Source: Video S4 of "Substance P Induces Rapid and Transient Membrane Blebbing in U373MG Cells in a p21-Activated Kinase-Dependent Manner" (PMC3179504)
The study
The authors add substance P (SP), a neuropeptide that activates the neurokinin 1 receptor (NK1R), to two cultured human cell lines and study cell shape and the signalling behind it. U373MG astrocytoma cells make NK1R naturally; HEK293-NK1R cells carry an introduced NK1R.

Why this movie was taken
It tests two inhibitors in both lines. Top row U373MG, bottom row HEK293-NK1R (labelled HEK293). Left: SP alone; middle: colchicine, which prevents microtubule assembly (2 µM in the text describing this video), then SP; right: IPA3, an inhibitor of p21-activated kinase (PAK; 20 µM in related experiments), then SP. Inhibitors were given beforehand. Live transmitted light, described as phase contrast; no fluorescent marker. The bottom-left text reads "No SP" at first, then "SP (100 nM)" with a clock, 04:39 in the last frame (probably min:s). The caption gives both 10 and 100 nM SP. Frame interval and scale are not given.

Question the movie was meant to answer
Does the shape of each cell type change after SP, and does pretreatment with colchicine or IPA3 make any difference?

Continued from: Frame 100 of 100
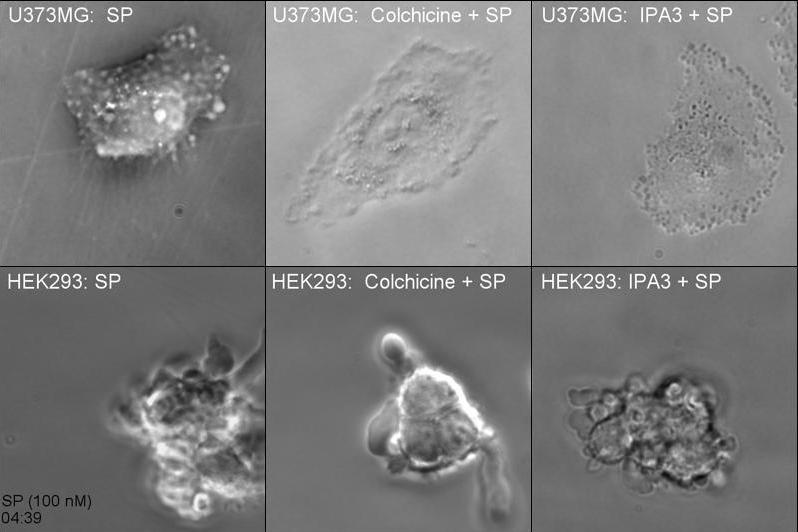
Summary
SP activates NK1R, which in other work signals through Gq/calcium and Rho/ROCK to raise myosin contractility; ROCK inhibition blocks SP-induced blebbing in HEK293-NK1R cells (PMC3443220). A tightened cortex can then retract the cell or push cytoplasm out as blebs wherever membrane detaches. The shape changes here fit that mechanism, although myosin and signalling were not seen.

The untreated U373MG cell was drawing in its tail by 3 s, fastest from 3 to 9 s and mostly done by 18 s, and small blebs appeared over its surface from about 9 s. Its front corners largely held while the margin between them bowed inward later. The untreated HEK293-NK1R pair was spread at 24 s, pulling in by 27 s, and its larger cell was rounded and blebbing by 30 s. Blebs grew under colchicine from about 21–24 s. The IPA3 cluster tightened steadily from about 3 s and blebbed from about 27–33 s. By 2:15 many blebs had become fingers, and from about 3:00 some shortened or passed their contents into new lobes. Blebbing continued to 4:39 in the untreated and colchicine HEK panels, with no recovery. The IPA3 panels repeat one image from 3:15 (HEK) and 3:21 (U373MG), so their later behaviour is unknown.

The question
Both cell types changed shape after SP. The untreated U373MG cell contracted and probably blebbed (frames 7, 13 and 52), while its colchicine- and IPA3-treated counterparts stayed spread (frames 13–100 for colchicine, to 74 for IPA3). Those two cells showed only local edge changes: tail-tip ridges that were already reshaping before SP under colchicine, and slow rearrangement of marginal bodies under IPA3. HEK293-NK1R cells blebbed with or without either drug (frames 26, 52 and 72), so neither inhibitor, as applied, prevented their response. The pattern suggests that microtubules and PAK are needed in U373MG cells but not in HEK293-NK1R cells. Other work agrees for PAK, reporting its SP-induced phosphorylation only in U373MG (PMC3443220).

The movie answers this partly. The contrast is clear, but each U373MG condition shows one cell, and there are no drug-only controls, pre-drug views or tests of drug effectiveness. The untreated U373MG cell's pre-SP view is a single repeated image.

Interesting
1. Blebs appeared at about 9 s on the untreated U373MG cell but only at about 24–30 s on the untreated HEK293-NK1R pair, although the IPA3-treated HEK cluster was already tightening from about 3 s. Coupling, adhesion or cortical strength may differ between the lines. Confidence is low, because separate recordings, SP mixing and recording gaps could shift onset. Calcium and myosin reporters, with a dye marking SP arrival, would test this.

2. HEK293-NK1R blebs became even-width fingers, then some narrowed behind swelling tips, as in the colchicine end bleb between 3:45 and 4:36. Under IPA3, a tip that seemed cut off refilled into a lobe, which suggests a hidden connection. Cortex rebuilt along the shaft may squeeze fluid into a weaker tip. The shapes are clear, the mechanism only moderately likely; the paper's Video S3 shows labelled actin within such fingers but does not resolve contractile cortex. Labelled actin, myosin and membrane at higher resolution, plus local blebbistatin inactivation or laser cutting of the shaft, would test it.

3. The IPA3-treated U373MG cell carried marginal round bodies before SP. Most persisted, rearranging slowly, and a new one appeared between 1:36 and 1:45. PAK inhibition, or an off-target effect of IPA3, might produce stalled blebs or vesicles. Confidence is low, since the cell was not seen before the drug, and a U373MG cell without IPA3 (given an NK1R antagonist in Video S1) also has some small marginal bodies. Imaging through IPA3 addition with a membrane dye, alongside its inactive analogue PIR3.5 and PAK knockdown, would distinguish these.

